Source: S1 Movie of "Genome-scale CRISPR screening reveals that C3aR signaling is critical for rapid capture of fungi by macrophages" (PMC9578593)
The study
The authors look for host genes that affect how macrophages interact with Histoplasma yeast, and test what the complement receptor C3aR, a G-protein coupled receptor, does in this interaction.

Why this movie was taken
It is the vehicle (DMSO) control for a comparison with cells treated with a C3aR antagonist. J774A.1 mouse macrophage-like cells express Lifeact-mEGFP, which labels F-actin (green). The Histoplasma yeast express mCherry (red). Yeast were added at 5 per macrophage in medium with 10% serum and spun for about 15 s before imaging at 37°C and 5% CO2. Single panel, merged green and red channels, spinning-disk confocal; the matching DIC channel is a separate movie. One frame every 90 s; the printed clock runs from 0.0 to 51.0 min. Scale bar 20 µm.

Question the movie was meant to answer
How do the F-actin, shape and position of a macrophage change over time when yeast are nearby, and what, if anything, happens between the cell and the yeast?

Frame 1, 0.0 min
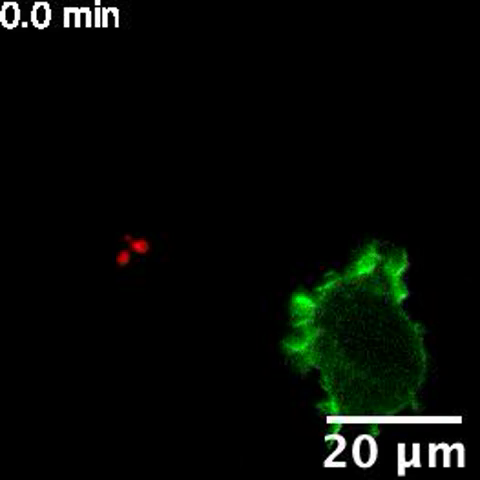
The macrophage here is a motile phagocyte whose shape is set by cortical actin. Lifeact-mEGFP reports where its filaments are concentrated. In macrophages generally, Rac- and Arp2/3-driven branched actin pushes out ruffles and lamellipodia, and receptors that bind a microbe redirect the same machinery into a phagocytic cup. Histoplasma yeast are small targets that macrophages readily engulf and in which the fungus can then survive. Serum can supply complement: C3 cleavage on the yeast wall would leave C3b/iC3b as an opsonin and release C3a, a diffusible ligand for the Gi-coupled C3aR. With only vehicle present, C3aR signalling is left intact, so the movie tests whether this cell senses, approaches and captures yeast.

At the start the two partners are separate. A small cluster of mCherry yeast, two main bodies plus a fainter one that may be a bud or an out-of-focus cell, lies more than 20 µm from the nearest macrophage edge, too far for contact. The macrophage is already active: F-actin is dense in ruffle-like folds along the margin facing the yeast and on the adjoining upper margin, while the opposite cortex is thin. That asymmetry could be early polarization toward the yeast, but one frame cannot separate it from the spontaneous ruffling usual in these cells.

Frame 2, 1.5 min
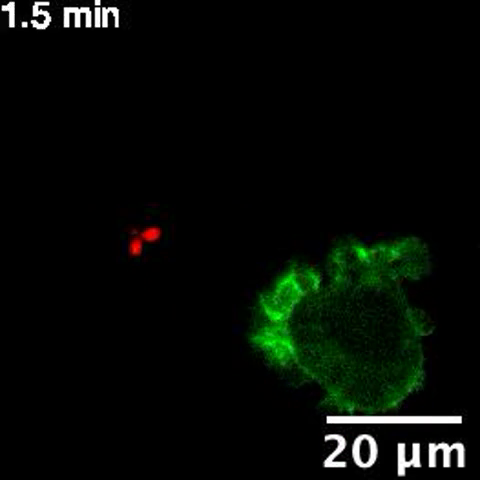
The macrophage is extending its protrusive front on the yeast-facing side. The F-actin folds there have pushed out about 4 to 5 µm in 90 s and reorganized into loops, probably ruffles cut in cross-section, as expected of fast branched-actin turnover. The upper margin still protrudes, but its Lifeact signal is now weaker and spread through broad lobes, so the densest F-actin is concentrated toward the yeast. At the far lower end, thin projections have disappeared from the plane, probably by retraction, and the cell outline is rounder there. Together these changes favour polarization over purely random ruffling, but one interval cannot establish chemotaxis or a role for C3aR.

The yeast remain out of contact, though the gap has narrowed from about 22 to 17 µm. The cell's own advance closed nearly all of it: the cluster shifted about 2 µm as a unit, but obliquely, which brought it less than 1 µm closer. Yeast cannot crawl, so that shift is probably passive drift in the medium or a field shift, and is not evidence of capture.

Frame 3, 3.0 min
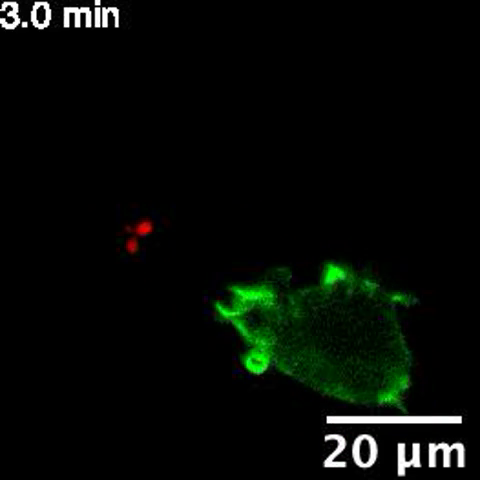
The macrophage has changed from a rounded, ruffling cell into an elongated, polarized one, with its front toward the yeast. Its F-actin-rich front has advanced about 5 µm and split into narrow, curved ridges, while the broad lobes on the upper margin have collapsed to short, dense remnants. The opposite side has drawn in about 2 µm and tapers to an F-actin patch with a short tail, probably a contracting rear with a retraction fibre. Front extension with rear retraction suggests that the cell is starting to migrate, probably through Rac/Arp2/3 protrusion in front and Rho-myosin contraction behind.

Beside the front, a ring of F-actin about 3.5 µm across encloses no mCherry signal. It is probably a macropinocytic cup or curled ruffle, not capture of a labelled yeast.

The yeast remain untouched. They shifted about 1 µm away, yet the gap shrank to about 14 µm, so again the macrophage closed it. This strengthens the case for directed approach, though chance alignment remains possible.

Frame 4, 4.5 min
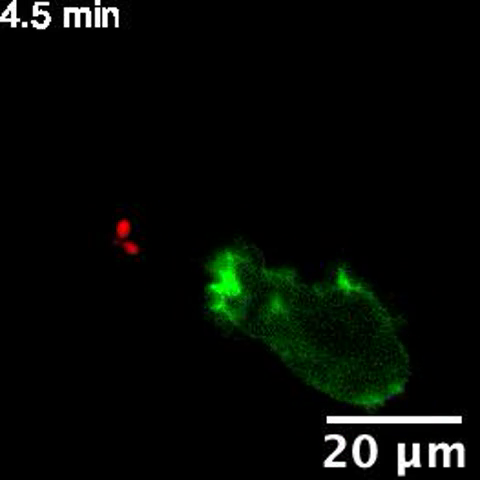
The macrophage is consolidating its protrusions into one leading front and steering it toward the yeast. The separate ridges have merged into a compact F-actin mass in a broad head, whose upper edge has spread about 5 µm, bringing it closer to level with the yeast. Elsewhere, the upper-margin remnants have shrunk and the small actin ring is gone from the plane. This pattern fits one front outcompeting the others, probably through local Rac/Arp2/3 feedback.

The rear has barely advanced. Its F-actin patch has spread into a cortical crescent and the short tail is no longer visible, consistent with actomyosin tension and fibre release. The cell is therefore stretching, with a slight neck behind the head, more than moving its whole body.

The yeast pair has rotated and shifted slightly away, probably passively, so it is not firmly anchored. The gap has nevertheless narrowed to about 10 µm. Turning toward the yeast supports chemotaxis, but does not identify the cue or show C3aR's role.

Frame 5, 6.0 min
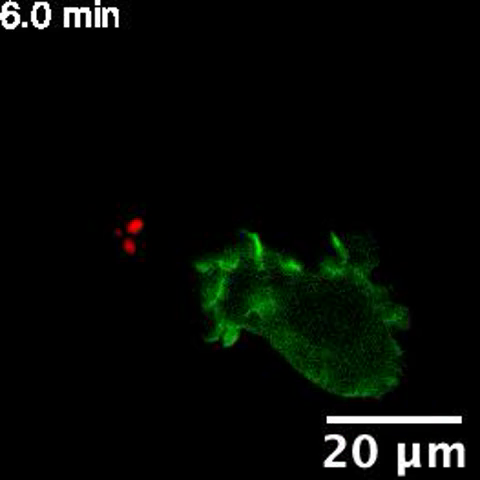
The macrophage has dismantled its compact leading actin mass and is now ruffling along much of its margin, so its approach has slowed. The dense F-actin at the front has broken into a thin ridge with short, finger- or fold-like projections at both corners, and the yeast-facing edge has gained only about 2 µm, at its upper corner. Such rapid loss and reassembly probably reflects cofilin-type disassembly feeding new Arp2/3 nucleation elsewhere.

Fresh blade-like ruffles stand on the upper margin, with a faint veil and a small lobe toward the rear flank. This weakens my earlier reading that one front had outcompeted the others: polarity is still labile, and the cell may be exploring in several directions.

The rear has drawn in about 1 µm as its F-actin crescent thinned, so the body is following slowly. The yeast have turned again, still untouched and about 9 µm away, with the small third body visible again. Orientation toward them persists, but this interval adds little evidence for chemotaxis.

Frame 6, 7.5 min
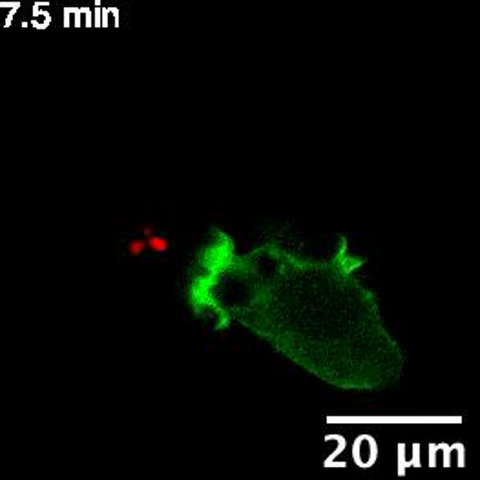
The macrophage has rebuilt a single dominant front, concentrating F-actin into a thick, continuous band facing the yeast. Lifeact there is much brighter than in the scattered ridges at 6.0 min, while the upper-margin blades and rear-flank lobe have collapsed, leaving one compact ruffle. The earlier dispersal therefore looks like a pause or reset, and competition between fronts is again plausible, probably through renewed local Rac/Arp2/3 activity.

The front has grown mainly sideways, its upper end rising about 5 µm to the yeast's level, with under 1 µm of forward gain. The rear has drawn in about 1 µm and its flank is smoother. Behind the front lie two actin-poor spaces, the larger about 4 µm wide. The matching transmitted-light movie shows rounded bodies there, so they are more likely vacuoles, probably macropinosomes, than gaps between folds.

The gap has narrowed to about 4 µm, but largely because the yeast rotated and shifted about 3 µm toward the macrophage. Passive drift is likeliest; pulling by a protrusion outside the plane cannot be excluded, though transmitted light shows none reaching the yeast. No contact or phagocytic cup is visible, so the reorientation supports directed approach more than the shorter distance does.

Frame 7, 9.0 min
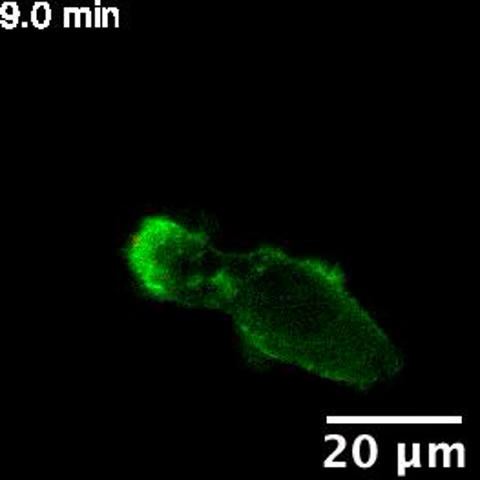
The macrophage has lunged onto the site the yeast occupied, turning its compact ruffle into a broad, rounded pseudopod. The front advanced about 9 µm in 90 s, its fastest gain so far. Lifeact now marks a thick crescent around the leading margin, probably Arp2/3-branched actin. The far rear has barely moved, so the cell has stretched to about 46 µm, with a neck behind the new head. The rear narrows, and the upper-margin blades have collapsed into a cortical band, again favouring one dominant front.

The bright mCherry bodies have disappeared from this plane, leaving only a faint trace at the pseudopod's edge, where the yeast had been. The matching transmitted-light movie, whose depth of focus is greater, shows no yeast, sharp or blurred, in the medium around the cell, while refractile bodies lie within the pseudopod's outline. Contact is therefore likely, with the yeast pushed or drawn above or below the section, and drift away from the cell is unlikely. The crescent could be an early phagocytic cup, but no yeast is visible enclosed, so engulfment is unproven. The lunge strengthens the case for directed approach, without identifying the cue.

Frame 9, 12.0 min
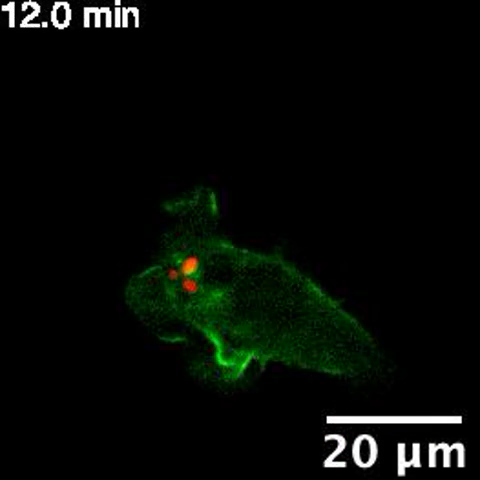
The macrophage has probably engulfed the yeast cluster and is carrying it inward. mCherry first reappears faintly just behind the thick F-actin crescent, and by 12.0 min all three bodies are sharply in focus, about 9 µm behind the leading edge. This supports capture at 9.0 min and makes drift out of focus unlikely. Still, one plane cannot show a sealed phagosome, and the yeast could lie in an open cup or fold.

The crescent first thickened toward the upper margin, then largely vanished within 90 s, leaving a thin edge and only patchy Lifeact around the yeast. In phagocytosis generally, actin clears as PI(4,5)P2 is lost and the cup closes, so this fits completed uptake. Inward movement is probably driven by myosin or by microtubule motors, neither labelled here.

The freed actin machinery is probably being reused. The macrophage raises a bright ruffle on its lower flank and a thin veil above, while the neck fills in and the rear draws in only slightly. Polarity has loosened now that the target is reached.

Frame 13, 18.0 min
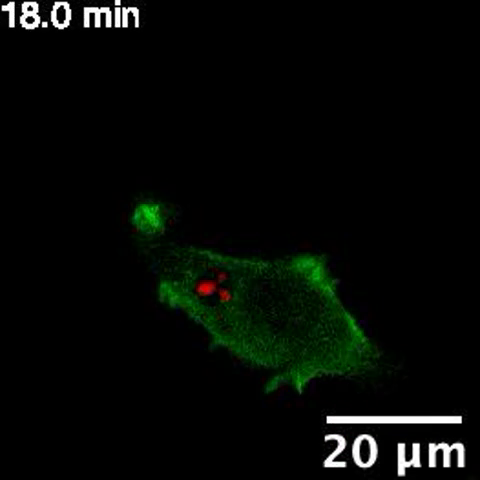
The macrophage now holds the yeast inside a membrane compartment, which strengthens the case for completed uptake. By 13.5 min the mCherry bodies sit to one side of a rounded, Lifeact-poor space about 6 µm wide, with cytoplasm all around it in this plane, and the matching transmitted-light movie shows a rounded vacuole there. It is probably a roomy phagosome that took in fluid, perhaps by merging with a neighbouring macropinosome. By 16.5 min the space has tightened around the yeast. Macrophage macropinosomes shrink in this way by exporting ions and water (PMC9203271), though a tilt through the plane could also narrow the space. The yeast turn and regroup, probably as the phagosome rotates, and no F-actin coat surrounds them. They end about 4 to 5 µm deeper in the cell than at 12.0 min.

The capturing pseudopod pulls back about 5 µm within 90 s, and the lower ruffle shrinks to a knob and vanishes. By 18.0 min the cell raises new ruffles on its upper shoulder and lower flank. It also sends a narrow stalk back out from the old front, ending in a dense F-actin knob. Only a haze and the knob lie in the confocal plane, but transmitted light shows the stalk joining the knob to the cell. The rear hardly moves, so the macrophage is exploring again rather than migrating.

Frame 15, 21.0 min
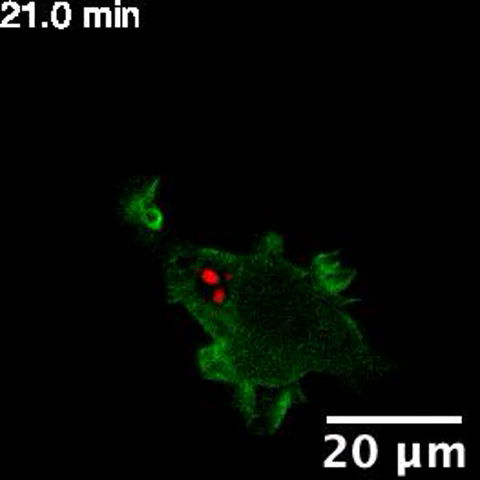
The macrophage has switched from directed pursuit to ruffling around most of its margin, consistent with renewed surveying and fluid sampling after capture. Thin F-actin blades first appear on both flanks, and by 21.0 min the cell has built a folded ruffle on its upper shoulder, a broad lobe on its lower flank and projections about 7 µm long beside it. Cortical Lifeact toward the rear weakens by about a third meanwhile, while that in the cytoplasm falls only about a tenth, so F-actin is probably being redistributed to these protrusions through Rac/Arp2/3 activity.

The cell keeps its narrow stalk extended from the old front. The F-actin knob at its end dims to a haze at 19.5 min, then brightens around a ring about 3 µm wide without mCherry. The matching transmitted-light movie shows the stalk continuous with the cell throughout, so the tip is probably moving through the confocal plane as it remodels. The ring is probably a macropinocytic cup, though an unlabelled particle is possible.

The yeast rotate and move only 1 to 2 µm, still within Lifeact-poor spaces without an actin coat. Transmitted light also shows several round vacuoles between them and the stalk, probably macropinosomes. This agrees with retention after uptake, but cannot show whether the yeast share one phagosome or whether the fungus is being killed.

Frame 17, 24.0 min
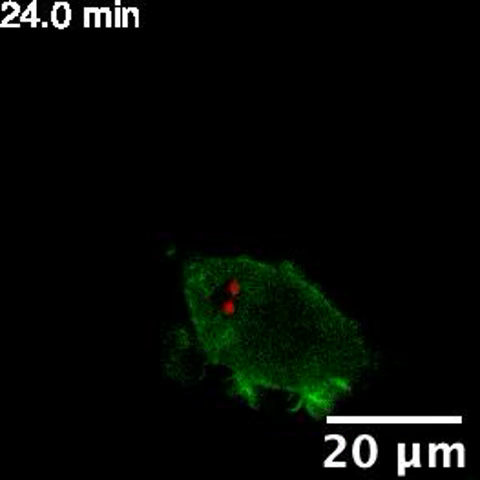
The macrophage is withdrawing its old front and moving its ruffling to the flank away from the upper shoulder. The F-actin knob at the end of the stalk first condenses beside its ring, then shrinks within 90 s to a speck closer to the cell, while the front edge draws back about 2 µm. The matching transmitted-light movie shows the stalk shortening into a pointed corner over the same interval, so the cell has pulled this protrusion back in. The ring's contents cannot be followed, so macropinosome uptake remains unproven.

The upper-shoulder ruffles have collapsed into smooth cortex, and the large lower lobe has withdrawn. By 24.0 min Lifeact is densest in two lower tufts, the brighter one toward the rear, with a faint veil beside the front flank. Rac/Arp2/3 activity has probably shifted there, perhaps starting a new polarity.

The yeast pair rotates and moves about 3 µm inward, largely with the retreating front, and still beside a Lifeact-poor space. The third body is no longer distinct and mCherry is dimmer, probably because of focus rather than killing.

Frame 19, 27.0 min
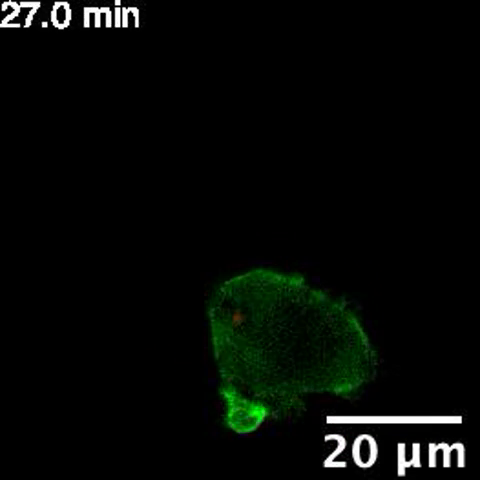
The macrophage is pulling in its old front and rounding up, while gathering its F-actin into one new protrusion at the corner between that front and the lower flank. Its long axis shortens from about 31 to 26 µm, mostly by front withdrawal, so contraction and loss of front adhesion probably dominate over migration.

Protrusion sites change within 90 s. The rear-side tuft fades, so it did not become the new front I suggested. The cell raises two blade-like ruffles from the retreating front and small loops below, then replaces them by 27.0 min with a bright, ring-shaped F-actin structure about 5 to 6 µm wide. It contains no visible mCherry, so it is probably a macropinocytic cup or curled ruffle, though an unlabelled target is possible.

Only one faint mCherry spot remains, beside a Lifeact-poor space. The abrupt dimming fits the yeast leaving focus as the cell rounds; it is not evidence of killing or expulsion. They now lie closer to the edge mainly because the front retreated.

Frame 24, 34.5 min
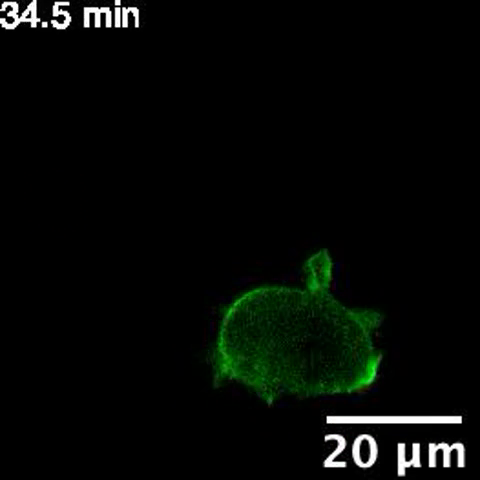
The macrophage has given up its old front and is rebuilding protrusions along the upper margin and at its former rear, a possible start of polarity reversal. By 28.5 min the ring-shaped ruffle has collapsed, and a Lifeact-poor vacuole about 3 µm wide, partly edged with F-actin, lies just inside that corner. This supports macropinocytosis, though a gap between folds could look similar.

The corner then ruffles again, stretches to a point and rounds up within 90 s, probably as adhesions release under actomyosin tension. A smooth cortical arc replaces it. The upper margin raises blades that form a V, then a loop, and by 34.5 min a narrow projection about 6 µm tall, probably a cup-like ruffle; it holds no visible mCherry. Lifeact brightens into a crescent at the old rear, but that edge has not advanced, so migration has not resumed.

The captured yeast have left the confocal plane, but the macrophage has probably kept them. The matching transmitted-light movie shows a compact group of refractile bodies inside the old-front cortex throughout, where mCherry was last seen, and nothing leaving the cell. Without label in focus their identity is not certain, and their fate cannot be judged. At 34.5 min transmitted light also shows a blurred, yeast-sized body more than 20 µm from the cell, with no mCherry in this plane, so another yeast is probably sinking toward the focus.

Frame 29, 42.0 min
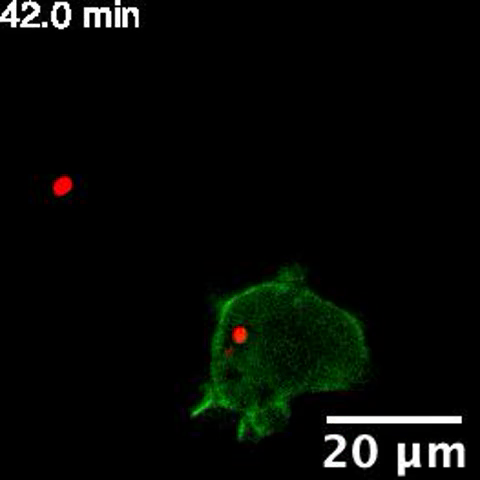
The macrophage has kept at least part of its catch. mCherry reappears inside it at 36.0 min and brightens as one body returns to focus by 42.0 min, with a fainter partner beside it. They lie just inside the old-front cortex without an actin coat, supporting retention after uptake; the brightening says nothing about fungal growth or survival.

Another yeast enters the plane at 36.0 min, about 24 to 26 µm away. It settled from above or below: the matching transmitted-light movie shows it as a blurred body at the same place at 34.5 min, so it was not expelled by this cell. It drifts to within about 21 µm of the nearest protrusion at 37.5 min and back to about 28 µm at 39.0 min, tumbling as it goes, probably passively.

The macrophage has not pursued it. A blade on the shoulder facing that yeast leans outward at 37.5 min but is gone by 39.0 min. The F-actin crescent at the former rear vanishes within 90 s, so the polarity reversal I suggested did not develop. Protrusion instead concentrates on the lower flank: a tuft becomes a ring about 3 µm wide, then a broad veil and, by 42.0 min, folded ruffles. Lifeact-poor vacuoles appear nearby, probably macropinosomes, which fits renewed fluid sampling more than chemotaxis.

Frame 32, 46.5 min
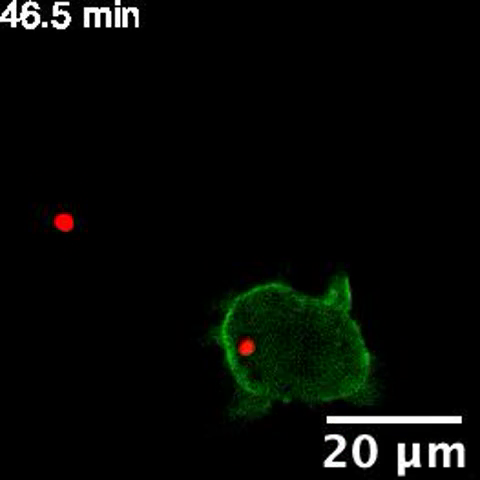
The macrophage keeps sampling its surroundings without setting up a new front. The blade at its lower corner closes by 43.5 min into an F-actin loop about 4 µm wide with no mCherry inside. By 45.0 min the cell has drawn the loop, now smaller, against its body, and by 46.5 min it is gone, leaving a faint veil. This resembles a macropinocytic cup closing and being taken in, but simple collapse is possible, and no vacuole nearby can be traced to it.

The other lower ruffles narrow to one projection, fray and withdraw, while the opposite shoulder raises a new blade about 5 µm tall by 46.5 min. Protrusion has again moved within minutes.

One yeast stays just inside the cortex without an actin coat, consistent with continued retention; its fainter partner has left the plane. The free yeast tumbles and drifts about 5 µm, probably passively, ending about 24 µm from the cell. The cell neither extends toward it nor advances, so a yeast at a distance similar to that of the first cluster at the start does not trigger pursuit here.

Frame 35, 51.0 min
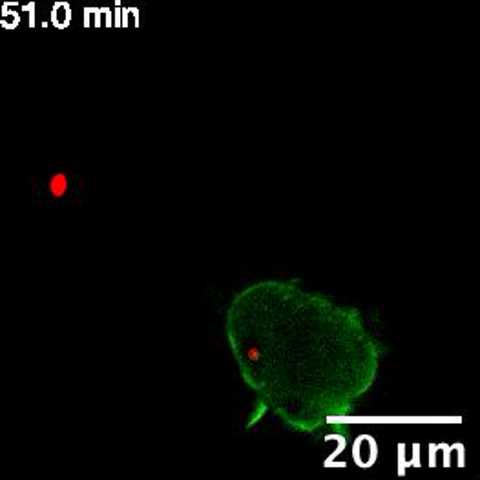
The macrophage ends the movie still holding a yeast, while its ruffling switches sides again without producing a lasting front. The shoulder blade has collapsed into a curled remnant by 48.0 min and later into short stubs. Protrusion then builds on the lower flank: by 51.0 min the margin has bulged about 4 µm behind a dense F-actin rim, and a bright blade about 4 µm long stands at the corner. The body has barely moved, so Rac/Arp2/3 activity is probably still wandering.

The internal yeast briefly shows a faint extension, probably its partner, then dims and shrinks. The free yeast stays bright, so bleaching is unlikely; leaving focus is likelier than killing. That free yeast tumbles and drifts to about 30 µm away, unpursued.

Overall, this vehicle-treated cell polarized toward, reached and probably engulfed yeast within about 12 min. C3aR's role needs the antagonist comparison across many cells.

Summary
The macrophage hunts by concentrating branched F-actin, reported by Lifeact, into one protrusive front. It then probably uses the same machinery to engulf what it reaches. At 0.0 min it ruffled on two margins, with the yeast cluster about 22 µm away. By 3.0–4.5 min it had elongated with its front toward the yeast. That front broke up at 6.0 min, re-formed at 7.5 min and lunged about 9 µm by 9.0 min, reaching the yeast's last position.

By 12.0 min all three mCherry bodies lay behind the leading edge and the thick actin crescent had largely gone, so uptake was probably complete. At 13.5 min the yeast sat beside a roomy, Lifeact-poor space, which tightened by 16.5 min. The cell then lost its polarity, extended and withdrew a narrow stalk from its old front (18.0–24.0 min) and rounded up by 27.0 min, raising short-lived ruffles at changing sites. The yeast left focus from 28.5 to 34.5 min, but one was still inside at 51.0 min.

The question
The movie answers the descriptive question largely clearly. The macrophage polarizes, advances toward nearby yeast (0.0–9.0 min), probably engulfs them (9.0–12.0 min) and retains at least one (36.0–51.0 min), while its F-actin returns to scattered ruffling. Directed approach is well supported: the cell's own advance closed nearly all of the gap up to 6.0 min, and passive yeast drift mattered mainly at 7.5 min. In other work, J774.1 macrophages also sped up toward *Candida* from more than 15 µm away (PMC3305454). Engulfment is inferred: at 9.0 min the yeast were almost out of focus, and one plane cannot show phagosome closure. Transmitted light shows no yeast left outside, and later a rounded vacuole at their site.

The movie cannot identify the cue, C3aR's role or the yeast's fate. In the companion antagonist movie, a cell that began about 8 µm from yeast ruffled but made no long pseudopod toward them, and lasting contact came only at about 52 min. That contrast fits a C3aR role, but it is one cell each. The antagonist, SB290157, can also activate C5aR2 at higher doses (PMC7859635), so many cells and a genetic test are needed.

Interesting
1. After capture the macrophage lost its front and ignored a second yeast 21–30 µm away (36.0–51.0 min). Distance alone is a weak explanation, since the first cluster began about 22 µm away, though the second yeast came that close only briefly. Receptor desensitization or a weaker cue could explain it. Confidence is high in the behaviour, low in the cause. Test: offer fed and unfed cells yeast or a C3a source at matched distances.

2. The yeast-containing space looked roomy at 13.5 min and tighter by 16.5 min. This could be a fluid-filled phagosome shrinking, perhaps after macropinosome fusion, which might affect the fungus's early environment. Confidence is moderate, since tilt could mimic it. Test: 3D imaging with a membrane marker and fluorescent dextran.

3. The cell re-extended a narrow stalk from its old front. The F-actin knob at its tip lay near the former capture site at 18.0 min, formed a ring without mCherry at 21.0 min and was pulled back by 24.0 min. The macrophage may be sampling fluid or residual fungal material there. Confidence is high that it belonged to this cell, because transmitted light shows the stalk, but low on its purpose. Test: z-stacks with dextran and a cell-wall stain.

